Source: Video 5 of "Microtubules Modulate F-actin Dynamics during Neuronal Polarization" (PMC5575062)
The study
The authors film cultured rat hippocampal neurons about a day after plating, while they grow several neurites and before or just as one becomes the axon, and ask whether microtubules and F-actin influence each other in growth cones.

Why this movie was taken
It is part of the basic description of untreated neurons, with no drug or knockdown. Cells were transfected before plating with Lifeact-GFP (green, labels F-actin) and EB3-mCherry (red, labels the plus-ends of growing microtubules, which can appear as moving spots called comets). Two separate neurons are shown side by side, one at stage 2 (several neurites, no axon yet) and one at early stage 3 (an axon beginning to form); the panels do not say which is which, but the right one is probably the early stage 3 cell. Epi-fluorescence, 60x objective, one image about every 2 s for 5 min. No clock or scale bar is visible in the frames supplied.

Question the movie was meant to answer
How do EB3 signal and F-actin movement behave in the growth cones of the different neurites of one cell, and is there any relation between the two?

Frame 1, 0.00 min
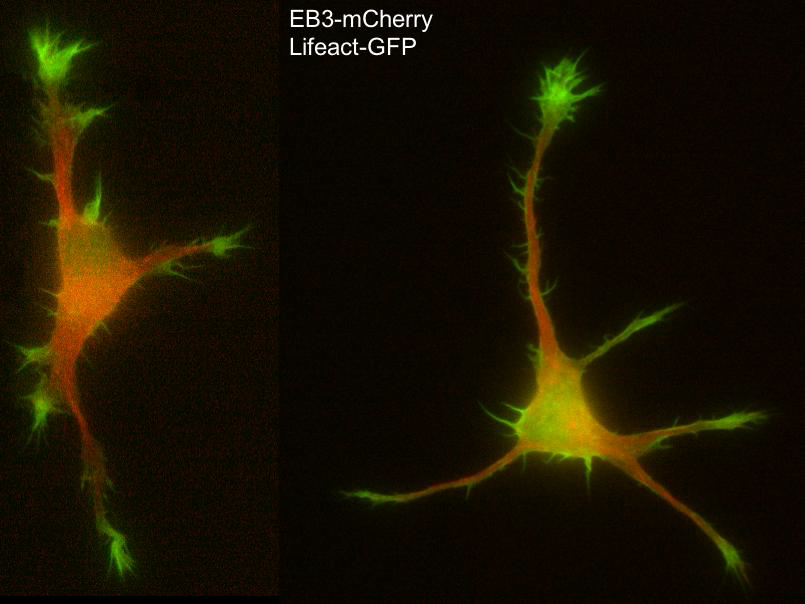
These two hippocampal neurons are breaking their symmetry: each has several neurites, any of which could in principle become the axon, and each neurite extends by coupling two polymers. Microtubules fill the shaft and grow mostly tip-ward, carrying EB3 on their growing plus-ends. At the tip, F-actin forms the filopodia and lamellipodial veils of the growth cone, where it normally polymerises at the edge and flows rearward, pushing against membrane and hindering or guiding incoming microtubules. The experiment asks whether EB3 signal and actin movement rise and fall together among the growth cones of one cell.

At the start the two systems are already segregated. EB3 dominates the somata and neurite shafts, while Lifeact is concentrated in growth cones and in short filopodia along shafts and cell bodies. The EB3 signal looks continuous, probably soluble protein plus overlapping plus-ends, so individual comets are not resolved here. The neuron with five neurites has one much longer than most, ending in a broad, spiky growth cone, while its siblings end in narrow tips; this is probably the nascent axon of the early stage 3 cell. The other neuron has actin-rich cones on several processes and side protrusions near its soma, consistent with stage 2. One frame cannot show growth or flow.

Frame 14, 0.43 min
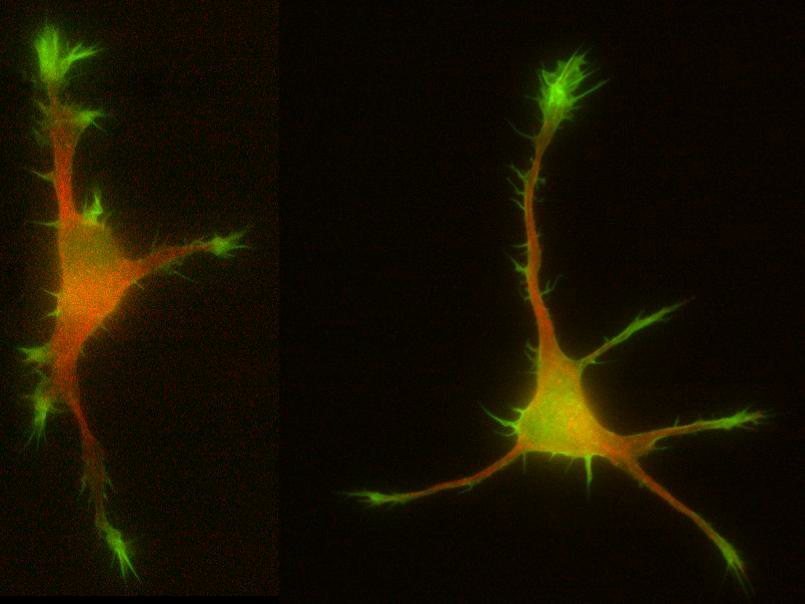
Actin turns over within seconds in both neurons, while microtubules grow tip-ward inside shafts that keep their shape. In the stage 2 cell, the Lifeact-rich protrusion on the soma shortens steadily to roughly half its length. The side protrusion on the upper process condenses, and the fringe of filopodia under the side neurite thins. These losses probably mean that rearward flow and disassembly are outpacing polymerisation at the tips. The same cell's lower growth cone does the opposite at its front, straightening from a hooked form into a longer spike, so protrusion and retraction are set locally rather than cell-wide.

In the other neuron, the large cone of the presumed axon rearranges its filopodia, and the tip of a short neurite reaches a little farther. EB3 moves along the shafts as faint comets over a bright soluble background. One starts at about 0.2 min in the last part of the axon and heads for the base of its cone, so growing microtubule ends approach that cone while its own base stays put.

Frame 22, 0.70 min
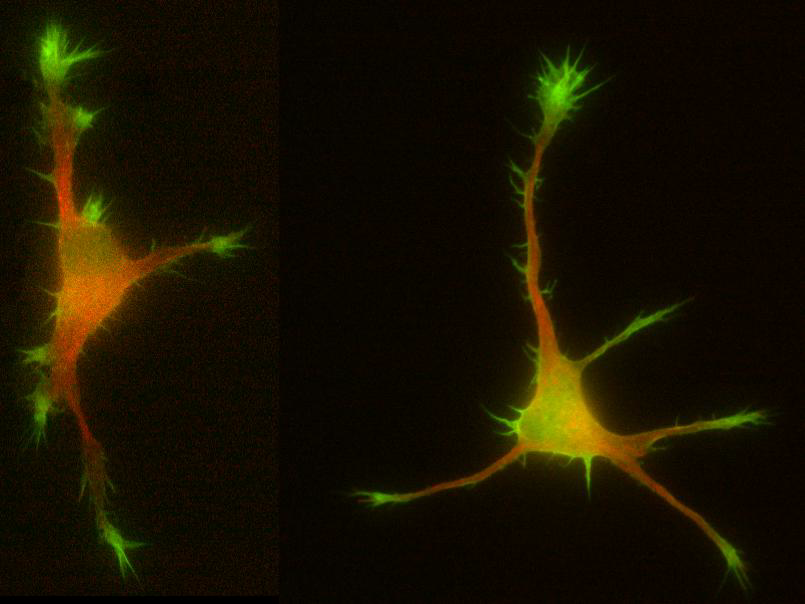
Both neurons keep reorganising actin with little net neurite growth, and the clearest change is from bundled to splayed filopodia. In the presumed axon's cone, the tightly grouped Lifeact-rich filopodia fan out into distinct, radiating spikes, some reaching slightly farther forward, while the cone's base stays put. New polymerisation at filopodial tips and sideways movement of existing bundles could both produce this; the frames do not separate them.

In the stage 2 cell, the soma protrusion stops its earlier steep shortening and becomes a compact tuft of several short spikes, so it is being rebuilt rather than simply lost. The side protrusion on the upper process condenses into a smaller knot. The lower cone, which had straightened into a spike, now extends a filopodium to one side and becomes forked, probably exploratory protrusion.

Microtubule growth continues underneath: from about 0.5 min an EB3 comet runs tip-ward along the middle of the axon shaft. It is still well short of the cone, so this particular microtubule end cannot have caused the cone's splaying.

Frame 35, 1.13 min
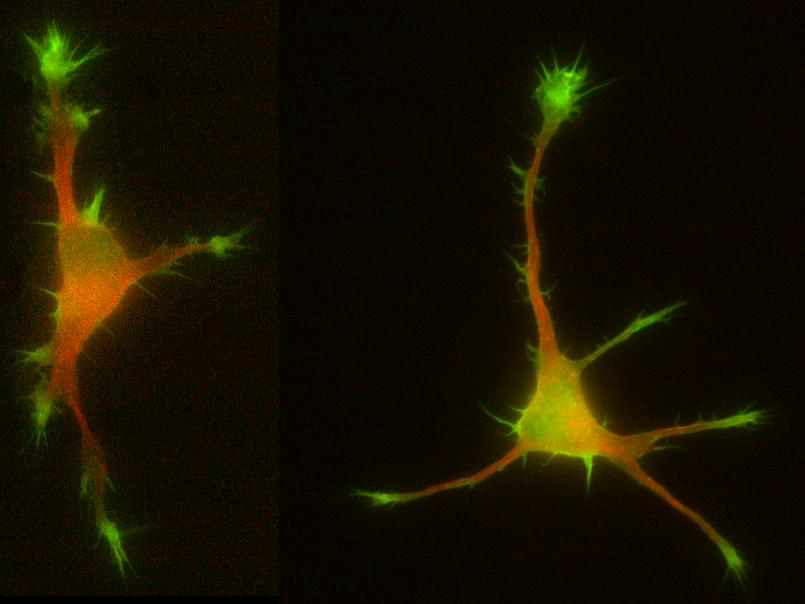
Actin in both neurons is switching between bundled and splayed arrangements. In the stage 2 cell, the tuft on the soma gathers within several seconds into a tapering wedge, and one spike then outgrows the others, leaving it slightly longer than before. Neighbouring filopodia probably zipper together while tip polymerisation outpaces rearward flow.

The upper cone of this cell does the reverse: its grouped filopodia spread to both sides. The lower cone's side filopodium does not withdraw; it thins, swings away from the tip and reaches farther, while the Lifeact-rich core behind it creeps back toward the soma. The knot on the upper process extends a thin spike.

In the presumed axon, some forward filopodia fold into bright knots near the cone's front while its base keeps its position, and one straight side filopodium lengthens.

EB3 comets travel tip-ward in several neurites, one of them entering the distal part of a minor neurite whose Lifeact-rich core begins to shift forward. That coincidence fits microtubule growth supporting advance, but one case cannot show it.

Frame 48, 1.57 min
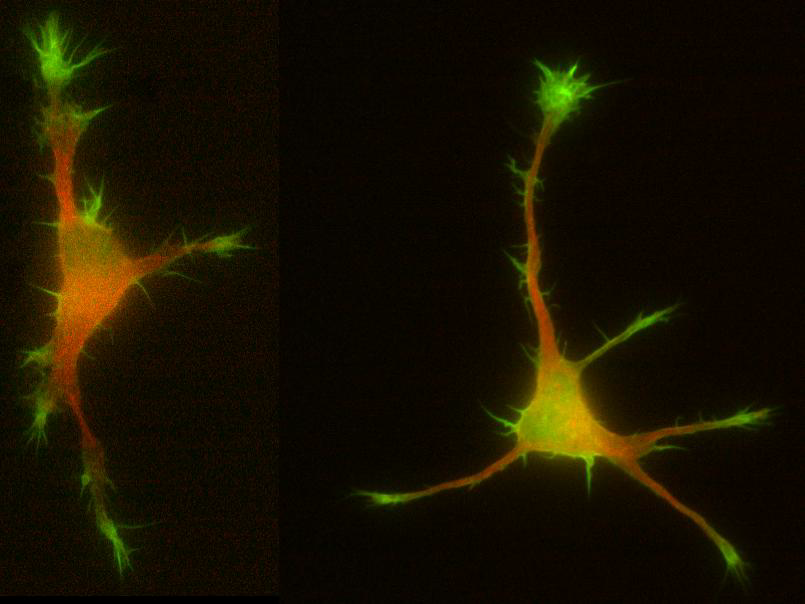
Filopodia in the stage 2 cell are separating again, showing that its actin bundles assemble and come apart over tens of seconds. The soma wedge first holds together, then splits from about 1.4 min into several spikes on a dense base, reversing the earlier gathering, probably by loss of lateral contact plus uneven tip growth. The upper cone's filopodia reach farther forward, and the knot below it tapers into a longer spike. The lower cone keeps its long side filopodium and adds a shorter one nearer the tip. The side neurite's compact Lifeact-rich knot loosens as filopodia rise from the shaft just behind it, so protrusion is not confined to the tip.

The presumed axon does not share this outward trend: its forward filopodia shorten, and the folded actin near its front slides back to the cone's centre, direct evidence of rearward flow. Meanwhile an EB3 comet moves the other way along the distal axon toward the neck of that cone. Microtubule growth and actin flow thus run in opposite directions, but the comet stays behind the cone, so their meeting is not seen.

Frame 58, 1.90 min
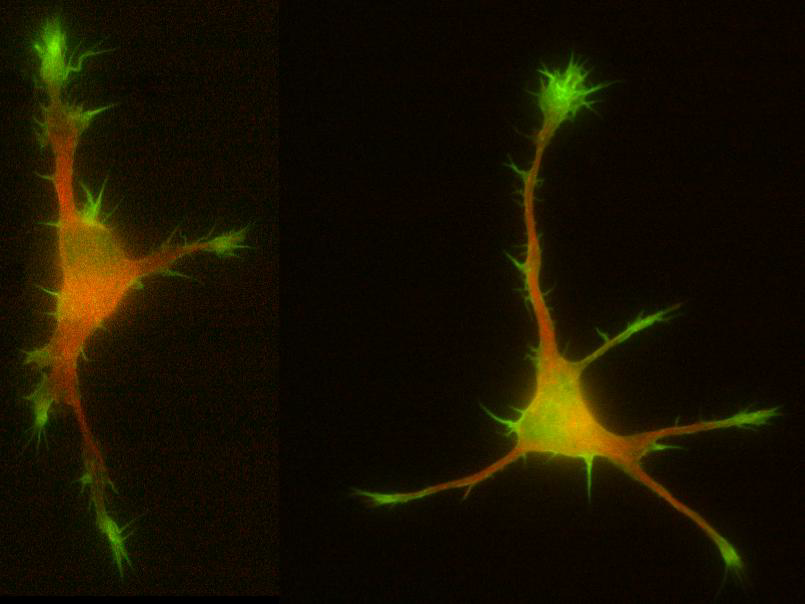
The stage 2 cell is dismantling individual filopodia by bending them before withdrawing them. A long, straight filopodium at the base of its side neurite curves, curls into a hook within about 6 s, then shrinks to a stub. Its tip probably lost adhesion while rearward pull on its actin continued, so the bundle buckled. Twisting of the actin core [PMC8960877] or flexible, cofilin-rich stretches of bundle [PMC9068697], both known from other work, could also bend it. A neighbouring filopodium under the same neurite stays extended meanwhile, so this control operates at the level of single filopodia. In the upper cone and in the lower cone, long side filopodia kink near their bases. The soma tuft stays split, with two dominant spikes.

The presumed axon reverses its earlier decline: forward filopodia re-emerge as a denser fan reaching slightly farther, while the long side filopodium shortens. Its cone base stays put, so this is renewed protrusion without measurable axon advance. The EB3 comet in the distal axon comes close to the cone's base as this fan reforms, a suggestive order in time but a single case.

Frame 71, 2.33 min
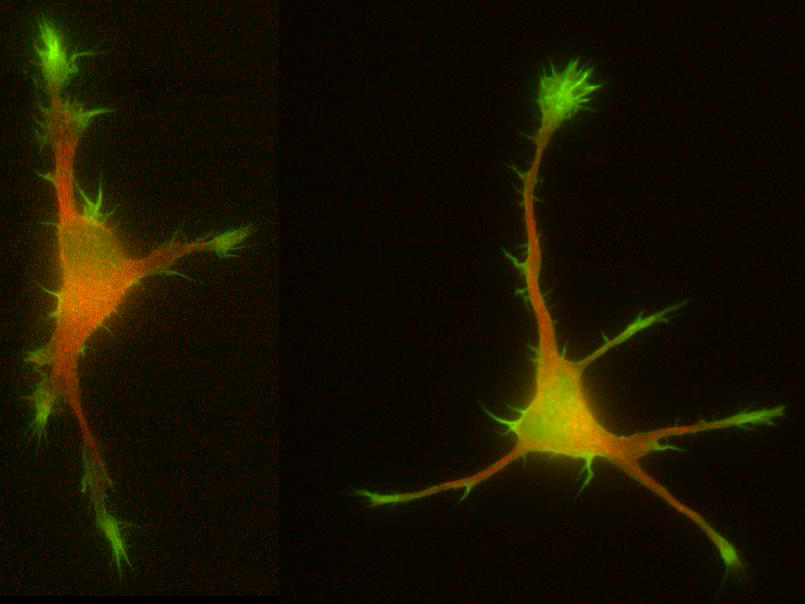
Filopodia in both neurons are now being gathered and bent rather than pushed outward, and the presumed axon's cone becomes lopsided. Its spikes on one flank draw in and the long side filopodium shortens further, leaving a compact fan of thick Lifeact-rich bundles tilted toward the opposite flank. Lateral merging of bundles, with withdrawal of the unmerged ones, probably explains this; the cone's base does not advance, so this is not yet a turn.

Beneath the same neuron's soma, a straight filopodium bends at about 2.2 min and ends kinked. Buckling is therefore not peculiar to the stage 2 cell, although this filopodium has not collapsed. Two minor neurites reach slightly farther at their tips.

In the stage 2 cell, the side neurite's cone tapers, the lower cone's side filopodia dim and shorten, and the upper cone's kinked filopodium folds into a sharp zigzag at its base, as if pushed from both ends.

EB3 comets keep moving tip-ward, including a bright one in a minor neurite of the other neuron, while the distal axon shows few. The axon cone's reshaping here therefore does not need a fresh arrival of growing microtubule ends.

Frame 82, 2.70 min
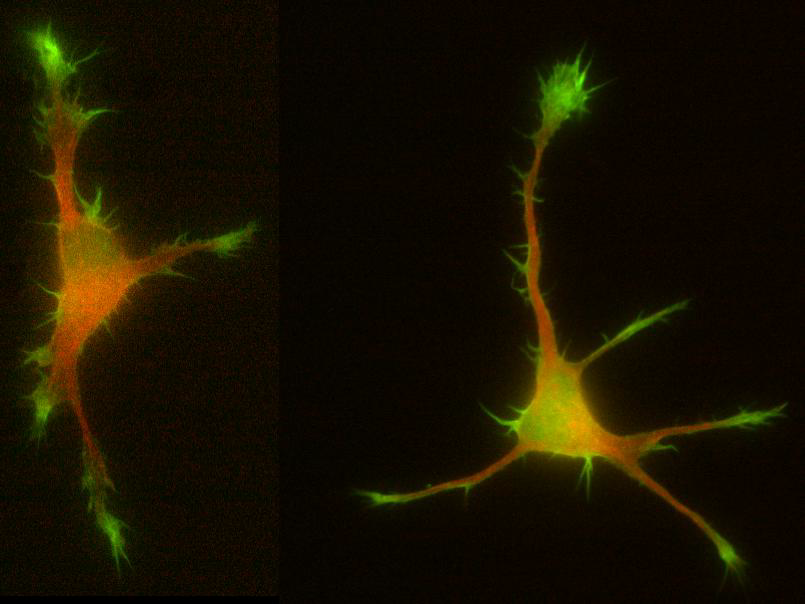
Bending is not a commitment to retraction: the kinked filopodium beneath the presumed axon-bearing neuron's soma loses its bent end by about 2.5 min and then stands as a straight spike. The filopodium may have re-straightened as compression on its actin bundle eased, or the bent part may have withdrawn while a neighbour grew; the frames cannot tell these apart. Either way, it recovers, unlike the hooked filopodium that collapsed in the stage 2 cell.

The presumed axon's cone replaces its tilted, compact fan with thinner spikes, several pointing forward and one sideways. Its lopsidedness was therefore transient and not the start of a turn, and its base still has not advanced.

In the stage 2 cell, the soma tuft's tallest spike holds until about 2.6 min, then shortens quickly. The upper cone tapers to a point and then spreads toward one flank, and a new filopodium rises toward it from the side process below. The side neurite's cone frays into separate filopodia, probably renewed local polymerisation.

A bright packet of EB3, probably several microtubule ends growing together, advances along the middle of one minor neurite of the other neuron. It is still behind that neurite's tip, whose actin barely changes.

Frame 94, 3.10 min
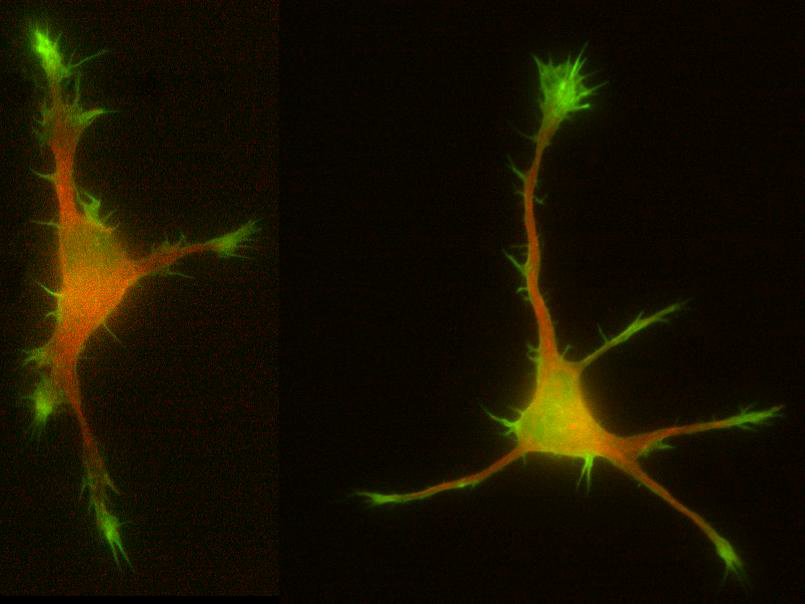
Both neurons are redistributing protrusive activity. In the presumed axon, new filopodia extend on the flank that had been emptier, turning the cone into a broad, cup-shaped fan. Its front and base hold position, so tip polymerisation there is probably balanced by rearward flow, while the direction of exploration shifts. The same neuron loses protrusion elsewhere: the recovered filopodium beneath its soma shortens, and a small side filopodium on one minor neurite disappears.

In the stage 2 cell, the soma tuft's main spike curls from about 2.8 min as it shortens, ending as a low hook. As with the earlier hooked filopodium, loss of tip attachment under continued rearward pull could explain this. On the opposite soma flank, by contrast, a thin, straight filopodium lengthens from about 2.9 min, so protrusion is still controlled filopodium by filopodium. The new filopodium on the side process lengthens toward the upper cone, the side neurite's cone splays further, and one prong of the lower cone outgrows the other.

The bright EB3 packet keeps moving tip-ward in the minor neurite, and comets also run along the stage 2 side neurite. The axon's cone widens without a comparable burst of comets, so the two are not rising together in this interval.

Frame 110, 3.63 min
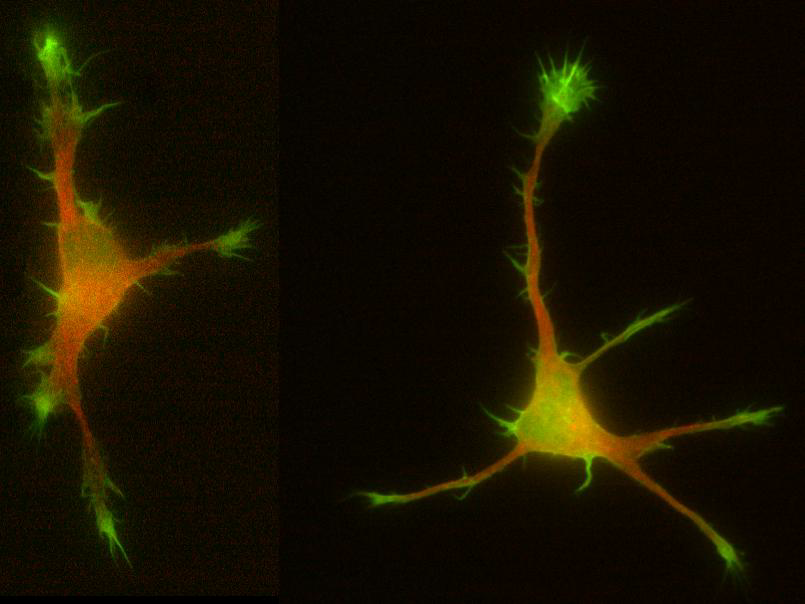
Filopodia bend and straighten independently in both neurons, even on one soma. In the stage 2 cell, the thin filopodium that had been lengthening on the soma starts to curve at about 3.4 min and ends hooked and shorter. Across the soma, a curved filopodium straightens by about 3.4 min and stays extended. Local differences in tip adhesion and actin tension probably explain these opposite fates better than any cell-wide signal. The soma tuft sinks into a low stub. On the upper cone, a flank filopodium folds over, and it and the filopodium rising from the process below come to form a continuous Lifeact-rich strand linking the two structures.

Beneath the other neuron's soma, the shortened filopodium lengthens again but bends near its end, so growth and bending can coincide. The presumed axon's cup-shaped cone fills into an evenly radiating fan, with Lifeact concentrating in a curved band near its rear from about 3.5 min. This could be actin gathered by rearward flow, or a folded bundle.

EB3 comets are again visible in the axon shaft from about 3.2 min, and the bright packet nears the tip of its minor neurite. The axon comets are still mid-shaft, too far back to explain the cone's filling.

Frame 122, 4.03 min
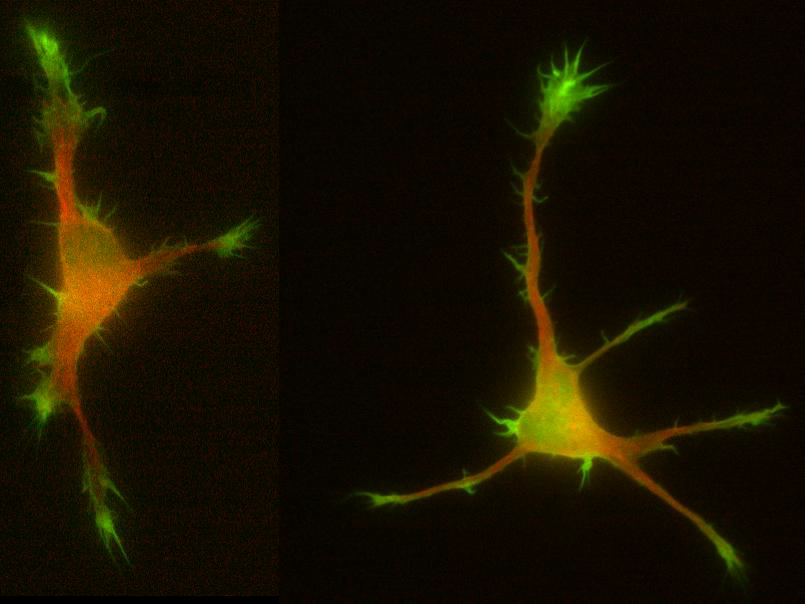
The stage 2 cell is restarting protrusion where it had been withdrawing. The sunken soma tuft sends up several separate filopodia from about 3.8 min, so its actin-rich base probably kept nucleating or elongating filaments after the main spike was lost. On the upper process, the long side filopodium arches at about 3.8 min, then its end curls into a hook within several seconds and its reach shortens, repeating the bend-then-withdraw pattern. The hooked filopodium on the soma is lost, leaving short, straight spikes nearby. The upper cone's bundles gather into a tapered tip reaching slightly forward. The lower cone instead keeps losing F-actin as its core retreats, while a new Lifeact-rich filopodium lengthens from the shaft behind it, so protrusion there is moving toward the soma.

The presumed axon's even fan becomes fewer, more separated spikes, with those on one flank lengthening and converging while its base stays put. Selective bundling and tip growth could explain this renewed asymmetry, but it does not establish turning. Beneath its soma, the bent filopodium shortens and straightens.

EB3 comets move tip-ward in the axon and in minor neurites alike, the bright packet reaching the cone of one minor neurite by about 3.8 min without an immediate burst of protrusion there.

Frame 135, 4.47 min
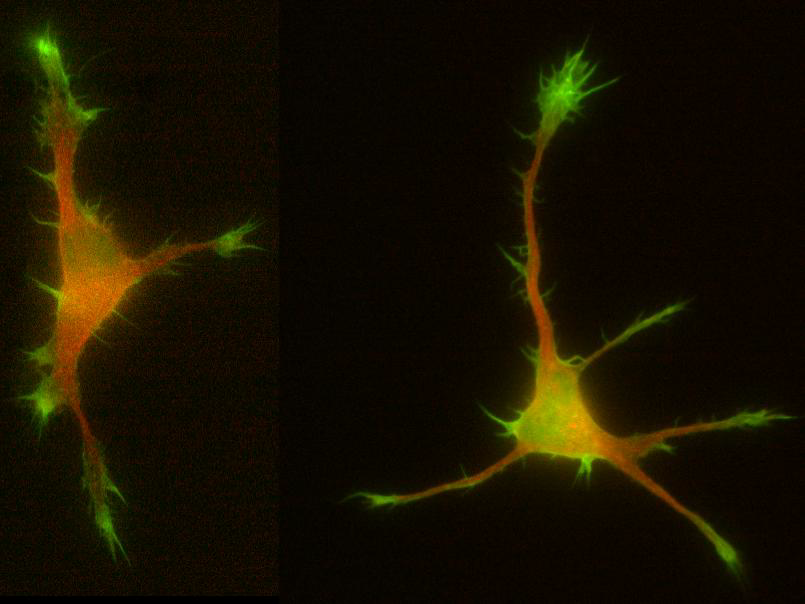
The stage 2 cell is shifting protrusion between sites again, and its newly restarted soma tuft does not last: its separate filopodia shorten over the interval. Rearward flow or disassembly probably overtook tip polymerisation there. Meanwhile, the side neurite's cone changes from a brush of filopodia into a compact Lifeact-rich core with divergent prongs, one of them a new spike visible by about 4.27 min. Straight filopodia also lengthen on the soma flank below it. The upper cone draws its tapered tip back into a dense knot, so its earlier forward reach was temporary. The hook below that cone collapses into a Lifeact-rich knot bearing one thin, straight spike.

In the other neuron, the presumed axon's forward filopodia lean and converge toward one flank, but the cone's base stays put. Two minor neurites extend tip filopodia, the larger gain being in the neurite whose cone the bright EB3 packet had reached shortly before. This order would fit microtubule arrival promoting protrusion. The second minor neurite also has a comet travelling toward its tip, but other neurites carry comets without gaining length, so the link remains a guess from one or two cases.

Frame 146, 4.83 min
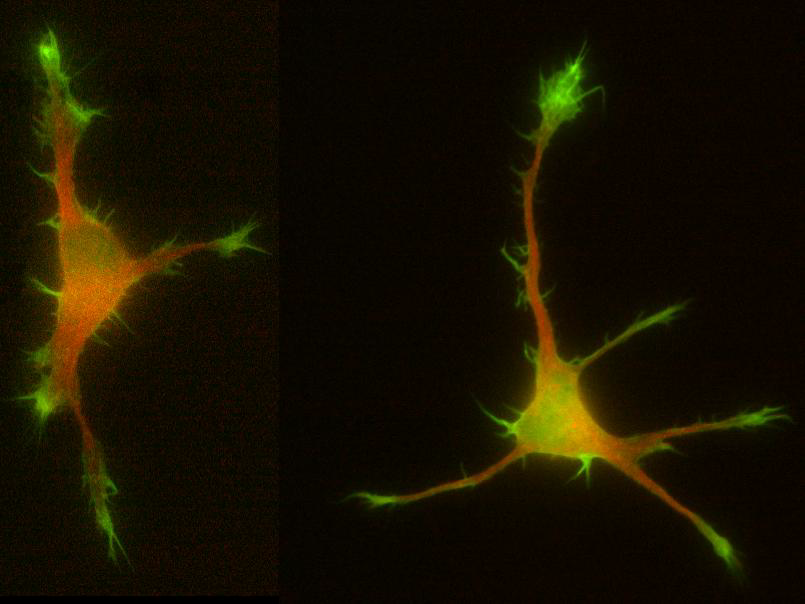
The presumed axon's cone is pulling its actin inward, and its longest side filopodium follows the bend-then-withdraw pattern seen earlier in the stage 2 cell. This filopodium is nearly straight at first, arches by about 4.67 min and ends sharply hooked with a shorter reach. Its tip probably lost adhesion while rearward pull continued, although twisting of the bundle could also bend it. Neighbouring filopodia draw into a dense, Lifeact-rich mass, while one forward spike persists and the cone's base stays put. Partway along the same shaft, a straight filopodium also becomes bent.

In the stage 2 cell, the upper cone's compact knot sends spikes slightly forward again, a filopodium behind the lower cone folds back, and the side neurite's cone keeps its divergent prongs.

EB3 comets meanwhile move tip-ward in the proximal axon, in minor neurites and along the stage 2 upper process. Those in the axon are far behind the cone, so its contraction happens without a visible arrival of growing microtubule ends, and the upper process supplies comets to a cone whose F-actin has been declining. Comet traffic and F-actin do not simply follow each other.

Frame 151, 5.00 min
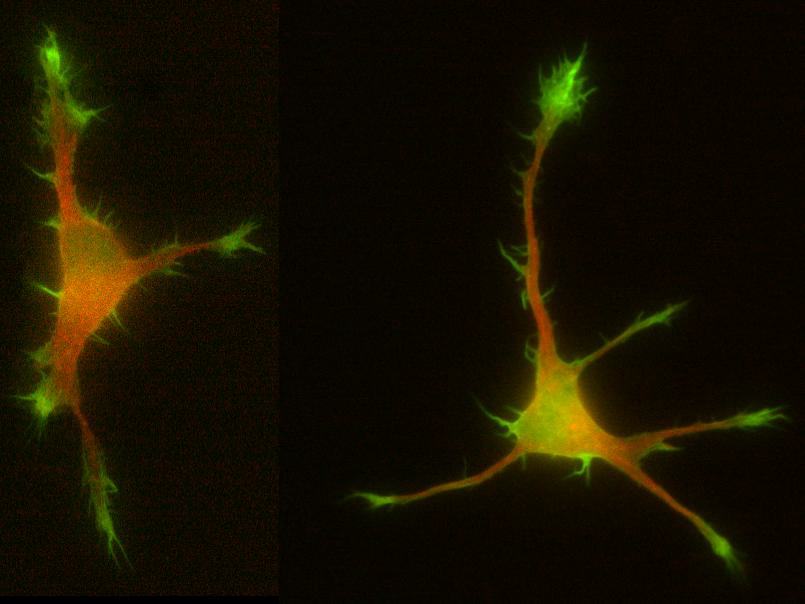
The presumed axon completes the bend-then-withdraw sequence: its hooked side filopodium folds closer to the cone and is lost as a distinct long structure by about 4.93 min, leaving short spikes on that flank. The forward spike persists and the cone's base stays put, so the loss is local and not a collapse of the cone. Along the same shaft, the bent filopodium straightens again, while beneath the soma the splayed tuft narrows and one spike curls. Bending therefore still has more than one outcome.

The stage 2 cell shows the same divergence on its soma: a slightly curved filopodium straightens as it shortens, and the longest one on the opposite flank also draws back. Differences in tip adhesion and actin tension probably decide each case.

Over the whole movie the axon's cone has not advanced, but smaller cones have moved. The stage 2 lower cone's core has retreated by about a sixth of its distance from the soma, its side cone has gained roughly a tenth, and one minor neurite of the other neuron has carried its cone forward by about a fifth. EB3 comets run tip-ward in retreating and advancing neurites alike, so microtubule growth in the shaft does not by itself decide whether a cone moves forward.

